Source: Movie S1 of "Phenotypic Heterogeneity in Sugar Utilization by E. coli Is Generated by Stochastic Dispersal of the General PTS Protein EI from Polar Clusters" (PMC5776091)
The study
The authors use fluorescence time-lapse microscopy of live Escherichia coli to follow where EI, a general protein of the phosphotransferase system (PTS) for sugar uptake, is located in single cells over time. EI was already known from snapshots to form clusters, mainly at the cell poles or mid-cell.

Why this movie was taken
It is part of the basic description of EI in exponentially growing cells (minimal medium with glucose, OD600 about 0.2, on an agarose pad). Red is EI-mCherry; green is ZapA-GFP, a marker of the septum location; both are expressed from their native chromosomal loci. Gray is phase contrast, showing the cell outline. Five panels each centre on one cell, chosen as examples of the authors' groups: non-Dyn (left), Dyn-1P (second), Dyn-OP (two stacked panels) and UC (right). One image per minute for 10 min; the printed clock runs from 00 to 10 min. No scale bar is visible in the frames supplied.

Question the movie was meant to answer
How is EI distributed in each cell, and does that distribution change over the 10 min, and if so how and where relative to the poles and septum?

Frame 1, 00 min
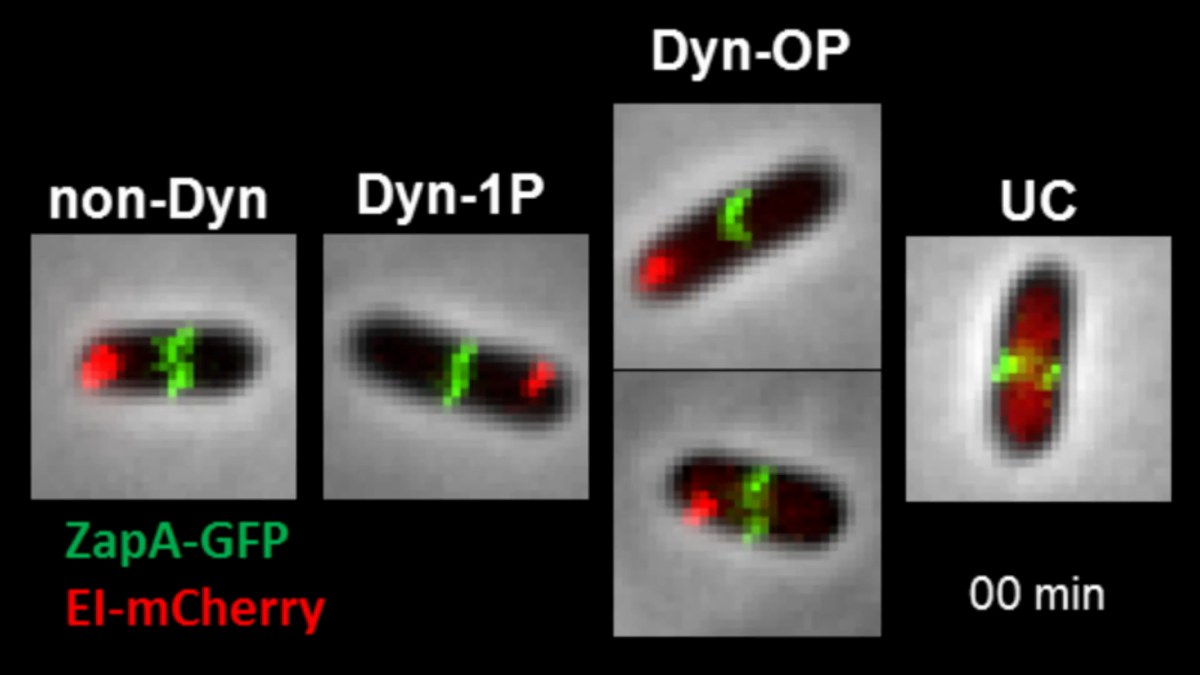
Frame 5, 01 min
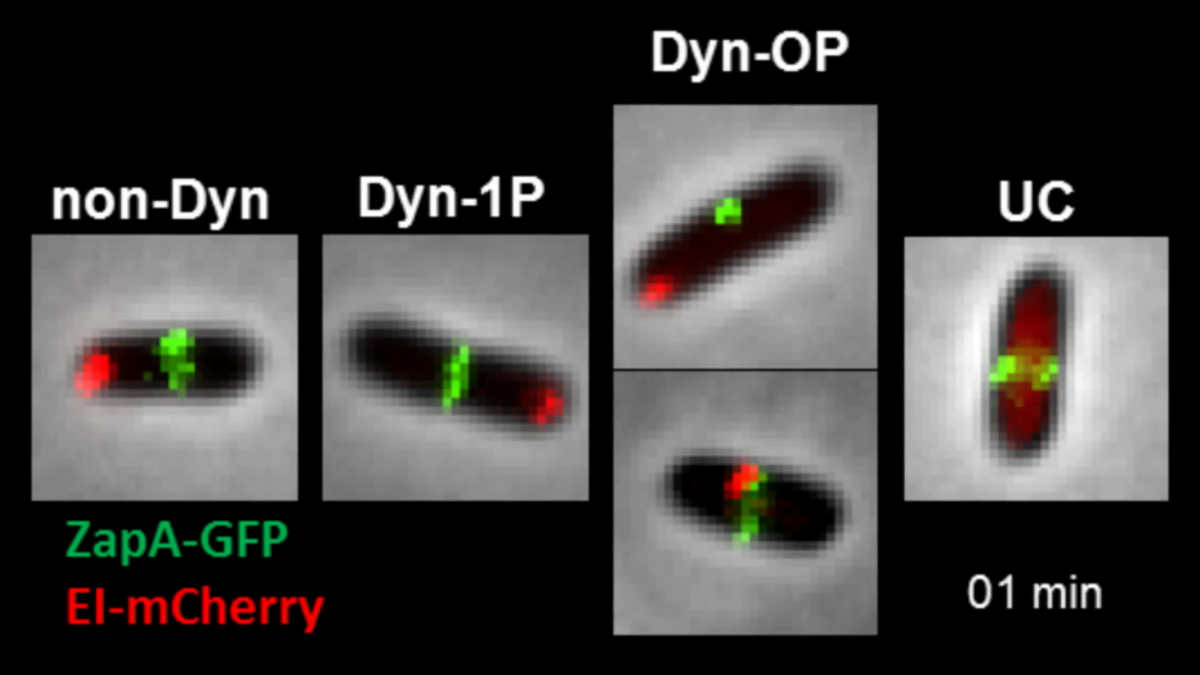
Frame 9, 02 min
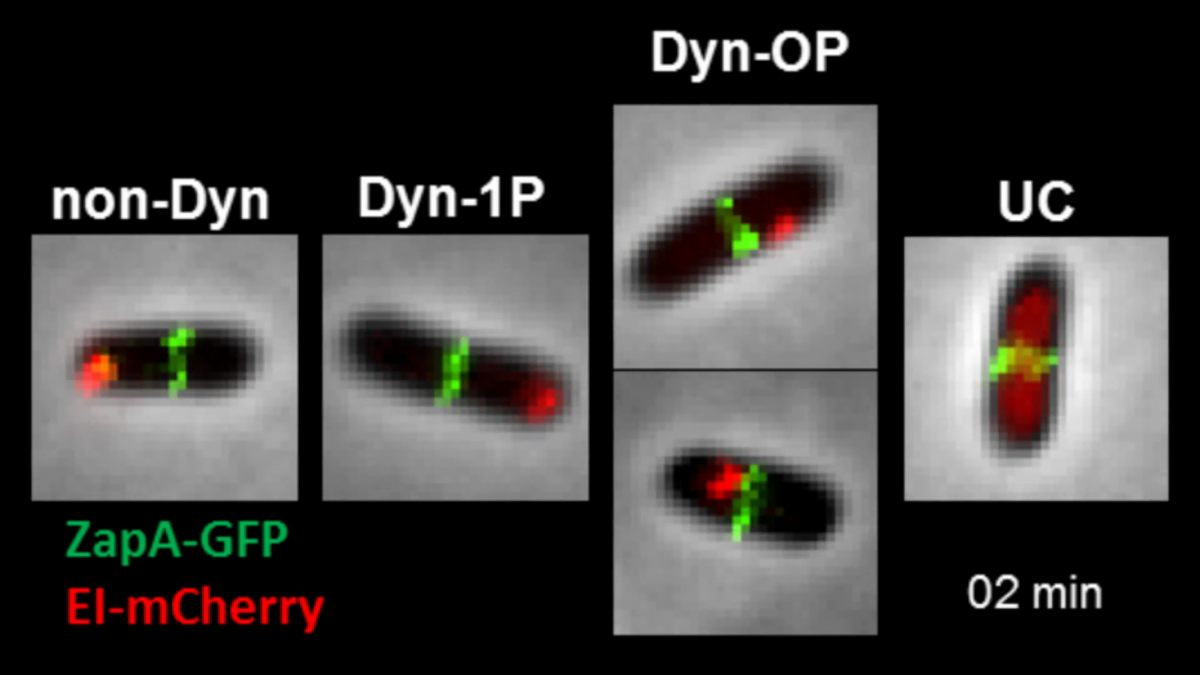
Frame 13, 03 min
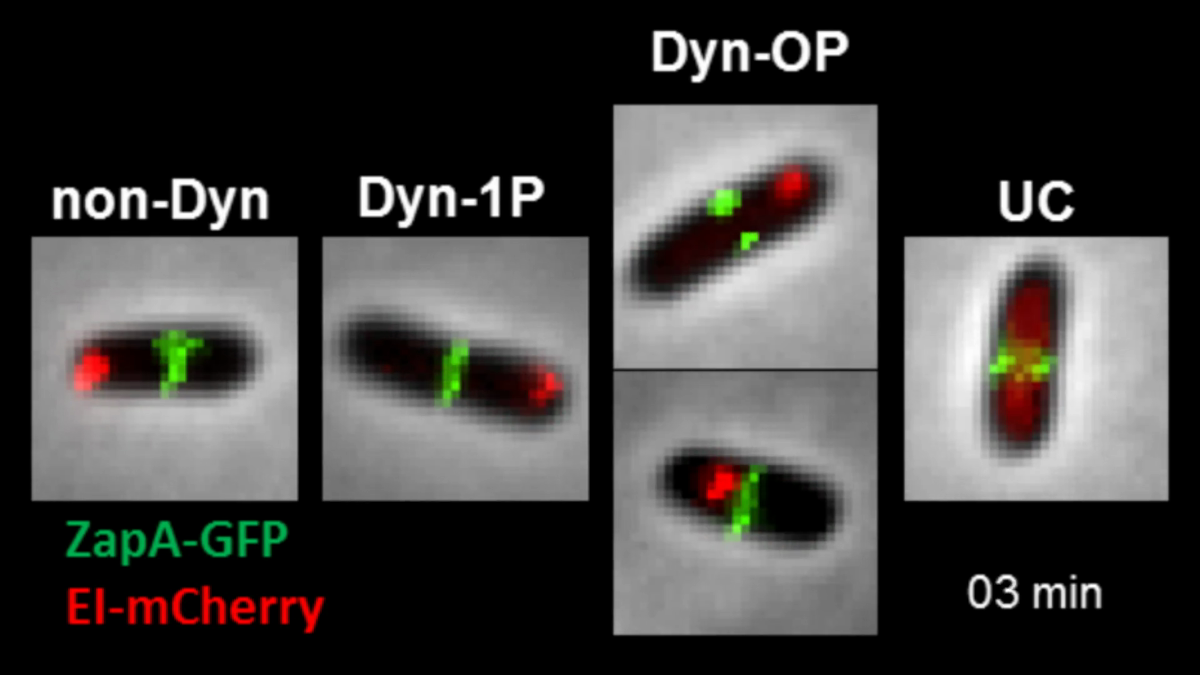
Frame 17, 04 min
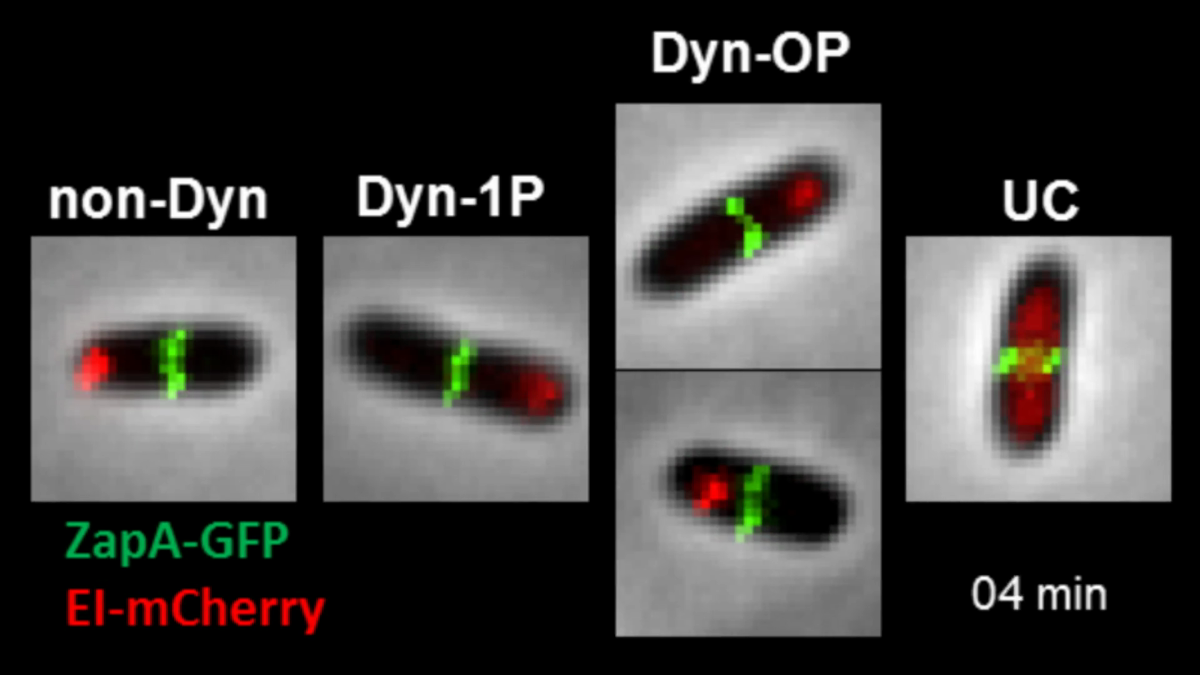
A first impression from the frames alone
One EI cluster crosses an assembled but unconstricted division ring in both directions, with long stays and sub-minute jumps. Seen: EI sits at one pole at 00-01 min, lies beyond the ZapA ring at 02, is in the opposite cap at 03-06, overlaps the ring at 07, is back in that cap at 08-09, and is at the starting pole at 10. Stays last minutes, but moves of about 30-80% of the cell length finish between one-minute images. One excursion turns back at the septum. Established: free EI would cross a cell in seconds, while large aggregates in E. coli barely move in a minute (PMC3636022). Inference: EI switches between a polar captured state and a highly mobile state. This could be a body moving faster than an inert aggregate, or rapid dissolution and regrowth elsewhere. Unequal stays and the turn-back argue against a clocked oscillator, although sampling is coarse.

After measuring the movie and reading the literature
Protein cluster hops between bacterial poles past septum
In one E. coli cell with an assembled but not visibly narrowing division ring, a single spot of a sugar-uptake enzyme is found at one end, then past the ring towards the other end a minute later, and ten minutes on back where it began; the source paper already describes this behaviour and shows this very cell.

What decides the mechanism could not be tested: there is no fast imaging through a jump, no photoconversion and no raw intensity. What follows concerns one selected cell, 1 of 4 clustered cells in the movie, with two crossings in ten intervals.

In that cell the EI spot behaves as the first reader said. The file holds 11 real images. Along the cell the spot sits at 0.10 and 0.07 of cell length, then 0.72, stays at 0.85-0.93 for four images, appears at 0.57 beside the ZapA ring (0.54), returns to 0.94-0.95 and ends at 0.09. The cap it leaves falls to the diffuse level. The body is no narrower near the ring than beside it, as far as phase contrast can tell. The cell was not flipped, and a static cluster in another panel stays at 0.07-0.11.

Relocation within a minute is seen; that one body travelled is inferred. A small coherent cluster that moves fast and lingers in the caps fits best, at about 65%. Small clusters move fastest and an inhibitor of metabolism slows them, and bleached large polar clusters recover only about 6% in ten minutes. Misfolded-protein aggregates at about 500 nm2/s would move only a quarter of a micrometre per minute.

Several results count the other way. At 7 min, with the spot beside the ring, diffuse signal roughly doubles, as partial dissolution might give; but the spot brightens too, and another cell shows a similar doubling without relocation, so display or focus could be the cause. The paper's Figure 5B shows a cluster dispersing and reforming at the other end over 100 minutes. The ring is incompletely visible at 1 and 5 min, so fluorescence focus is not constant. Free diffusion gives as many small steps in 5-36% of simulations; only the polar preference (3-5%) and the small-plus-very-large combination (about 1% or less) look unusual, and these were picked after looking. Trapping is therefore a suggestion. The 'turn-back at the septum' is one image and not evidence of reflection by the ring. Ten intervals cannot exclude a clock.

The core finding is not new. The paper defines this class by switching between poles or pole and mid-cell, says clusters spend most time at poles and little relocating, and prints this cell in Figure 1A and its track in Figure 1C. Pole-to-pole moving foci were described earlier for IbpA-YFP. Left over is the modest remark, from one cell, that an assembled but not visibly narrowing ring does not bar passage, which is expected while the cell centre is open.

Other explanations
1. Dissolution and regrowth elsewhere: about 28%. For: Figure 5B shows a cluster near 0.13 at 0 min, diffuse at 45 min and a cluster near 0.93 at 100 min; cluster formation is called rapid; some SDI traces in Figure 2B rise abruptly; diffuse signal rises at 7 min. Against: 0 of 11 images lack a spot; diffuse signal does not rise at either crossing (L/R 31.3/29.8 -> 29.8/31.1 at 1-2 min, 22.3/21.5 -> 12.5/15.2 at 9-10); dispersal is described as gradual. One-minute sampling with saturated, possibly rescaled overlays cannot exclude it.
2. Two permanent polar clusters alternately in focus: about 3%. For: the ring display does vary at 1 and 5 min. Against: a spot also at 0.72 and 0.57; vacated cap at diffuse level; phase edge sharpness stable.
3. Assembly error or flipped cell: about 1%. Against: registration and matching Figure 1A.
4. Clocked oscillator: about 3%. Unequal stays argue against; 10 intervals in 1 cell cannot exclude it.

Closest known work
Nearest: PMC5776091 (opened, source): same phenomenon and same cell. Left over: only the explicit remark that passage occurs with an assembled, unconstricted ring, and dwell-and-jump kinetics, which one cell cannot establish.
PMC2957392 (opened): IbpA-YFP foci move pole to pole in E. coli imaged every 2 min, and large foci are immobile; different protein and growth phase, no ring marker.
PMC3636022 (opened): IbpA aggregates diffuse passively, of order 500 nm2/s depending on size, with nucleoid exclusion to poles and mid-cell. That gives about 0.24 um rms per minute; the crossings here would be about 1.6 and 2.1 um for an assumed 2.5 um cell. The reader's contrast holds for such aggregates, not necessarily for small EI clusters.
PMC5966378 (opened): DnaK-IpaC complexes held at poles by the nucleoid, with molecular exchange between poles; not a whole focus hopping.
PMC13707461 (opened in passages): review of the metabolically fluidised cytoplasm, citing Parry et al. 2014, not opened. Searches returned no later TmaR or EI-condensate papers.

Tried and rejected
First rotation test on uncentred crops hit its search limit; redone in cell coordinates. Mass conservation across a jump abandoned: red saturates and total signal fluctuates. Native pixel size not recoverable, so micrometre values assume a 2.5 um cell. First diffusion fit crashed, rerun; it gives only a lower bound, about 0.005 um2/s, and the step-size count alone does not reject free diffusion. My earlier statements that the diffuse signal never rises with relocation, that the vacated cap has no peak at all and that the ring stays in focus were too strong; checks correct them.

